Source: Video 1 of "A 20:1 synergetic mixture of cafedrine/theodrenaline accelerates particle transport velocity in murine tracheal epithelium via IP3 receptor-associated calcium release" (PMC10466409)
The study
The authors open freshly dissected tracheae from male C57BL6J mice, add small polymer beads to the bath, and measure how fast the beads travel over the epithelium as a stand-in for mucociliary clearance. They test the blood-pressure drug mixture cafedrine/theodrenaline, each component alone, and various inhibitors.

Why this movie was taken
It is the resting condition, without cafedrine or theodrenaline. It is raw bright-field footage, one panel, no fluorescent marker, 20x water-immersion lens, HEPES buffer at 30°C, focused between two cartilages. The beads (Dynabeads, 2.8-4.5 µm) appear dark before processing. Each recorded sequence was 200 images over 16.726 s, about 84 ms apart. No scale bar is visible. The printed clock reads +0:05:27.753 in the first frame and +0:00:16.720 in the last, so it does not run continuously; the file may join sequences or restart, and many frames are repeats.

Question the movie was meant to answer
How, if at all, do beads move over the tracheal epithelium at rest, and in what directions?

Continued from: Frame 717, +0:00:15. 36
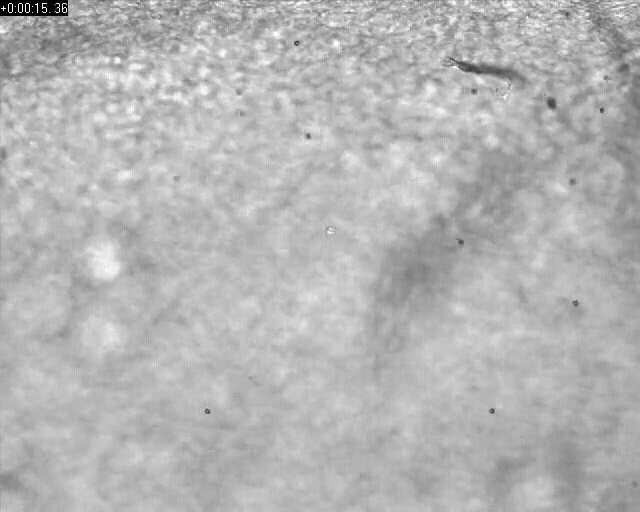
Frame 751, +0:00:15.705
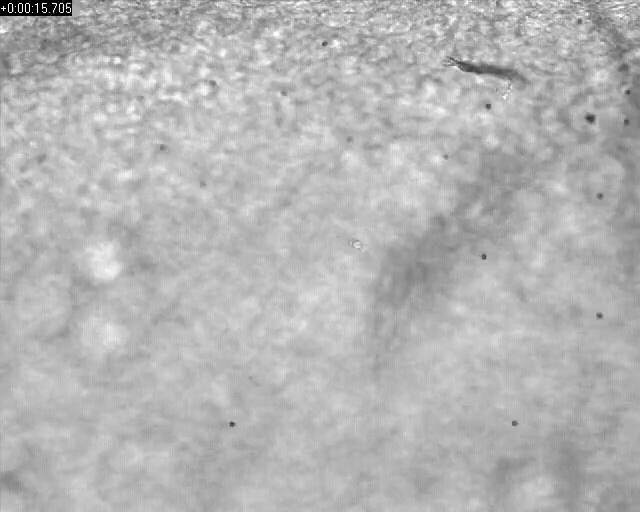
The resting epithelium maintains one-way clearance, and the clump's surge proves brief. By bead size, it travels at about 65-75 µm/s for a quarter second, then slows smoothly to about 30, nearly matching the bead ahead, which holds roughly 25-30 while its focus shifts. The clump slows approaching the stretch where that bead slowed earlier, so local drive or fluid height probably matters. Escape from a soft mucus contact could explain the acceleration, but not by itself the later slowing.

The bead on the held body's outer side creeps at about 17-20 µm/s near the pale strand, then turns sharply away from the textured edge and quickens to nearly 30. Flow deflected around the strand would explain the turn; differently angled cilia or a height change could also contribute.

Mid-field particles now move at only about 26-29 µm/s, about half their pace near 8 s, although beads nearer the textured edge still reach 40-50. The weakening is thus plainest away from the edge, where out-of-focus tissue beneath sharp beads suggests they ride higher above the cells. The strand and body stay held.

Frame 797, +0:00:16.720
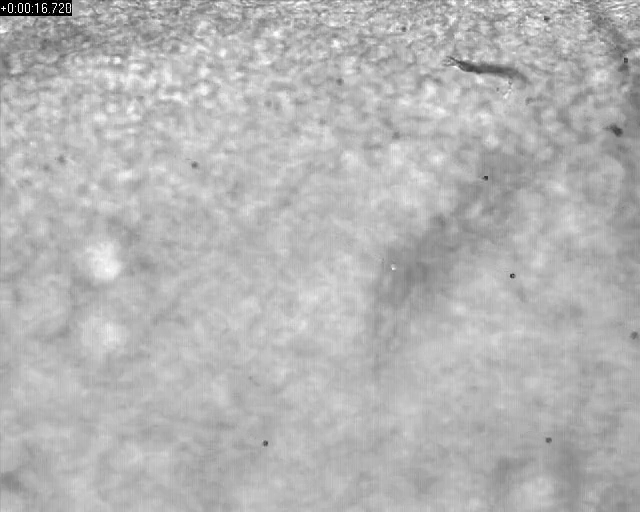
The resting epithelium ends the sequence still carrying particles one way, with no reversal that would suggest loss of coordinated drive, but mid-field flow is at its slowest. Beads there move at about 21-26 µm/s by bead size, less than half the peak near 8 s, and their paths now slant nearly 30 degrees away from the line of the textured edge. Another refractile particle, not the one that crossed earlier, travels along at about 30. One bead that stays sharp has lost half its speed since midway, so focal shifts do not explain the decline.

The bead leaving the strand bends back toward the textured edge and fades, repeating the flow pattern behind the held body. The clump slows from about 30 to 15 µm/s near the dark downstream margin, supporting a lasting slow zone. A bead close to the edge upstream still averages about 55 µm/s, twice the mid-field pace, so strong local drive persists there.

Over one full 16.7 s recording, this tissue shows directional but patchy transport without drug, over a broad flow that rose and then fell. Coordinated cilia probably drive it, but beating itself was not resolved, and the turning of the paths makes some changing bath current likely. The image marks no larynx; the caption calls the motion orally directed.

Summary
In the mouse trachea, ciliated cells burn ATP through dynein motors to bend their cilia, and planar alignment normally adds many small strokes into one flow toward the larynx. Here, without drug, beads travelled one way over stationary tissue for one continuous 16.7 s recording, with no sustained reversal or general stop. The broad mid-field flow was not steady. Judged by bead size, it rose smoothly from about 30 µm/s to about 55 near 7.5-8 s, then fell to about 24 by 16.7 s, while its paths turned from about 12-15 to nearly 30 degrees away from the line of the textured edge.

Near the finely textured edge and the held elongated body, transport was patchier and followed that rise and fall less closely. One bead almost stopped (about 4.3 s) before moving on by 6.2 s. Several particles, including a clump of beads, surged in the same stretch just upstream of the body, in the first second, near 4 s, near 10 s and near 14 s, reaching 75-110 µm/s. The clump slowed to about 15 µm/s beside the body and its pale strand (12-14.4 s), briefly reached about 75 (15 s), then slowed again near the downstream margin. Ciliary beating itself was not resolved.

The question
Yes, beads move at rest, all in one general direction, roughly along the textured edge and away from it at a slant, with local bends and large speed differences. The frames from 0.43 to 3.11 s establish the shared direction, those from 7.5 to 10.4 s the fastest flow and the local surges, and those from 12.1 to 16.72 s the persistence of direction as speed falls. The larynx is unmarked in the image, but the caption calls the motion orally directed, which agrees with the cranial transport reported in this preparation (PMC2654158).

Coordinated cilia are the probable driver, and the rough speeds bracket published resting means of 39-48 µm/s (PMC2654158), but a bath current is not excluded. Speeds lack a scale bar, and bead sizes of 2.8-4.5 µm leave them uncertain by about a quarter. This untreated recording alone says nothing about cafedrine/theodrenaline.

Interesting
First, mid-field flow nearly doubled, then more than halved within 17 s, and turned as it slowed. I am confident of this: beads equally sharp in the same place show it. Slower beating alone would not turn the paths, so a changing bath current probably contributes. The companion drug recording of the same field also slows strongly within its sequence, so a speed measured then depends on when it is sampled. High-speed imaging of beating while tracking beads at several heights, with a cilia-arrested trachea as control, would separate the causes.

Second, the stretch just upstream of the held body repeatedly sped particles up, whether or not mid-field flow was rising. A lasting patch of denser, stronger or better aligned cilia is likely, though tissue slope and bead height could contribute. Staining the same field for acetylated tubulin and basal-foot orientation would test this.

Third, several beads bent toward the textured edge just beyond the held body. In the companion recording the body is gone, and nearly all of the few beads tracked there keep slanting away, which supports the body deflecting flow; the drug and the small number of beads keep this tentative. Removing the body without adding drug, then re-tracking, would settle it.

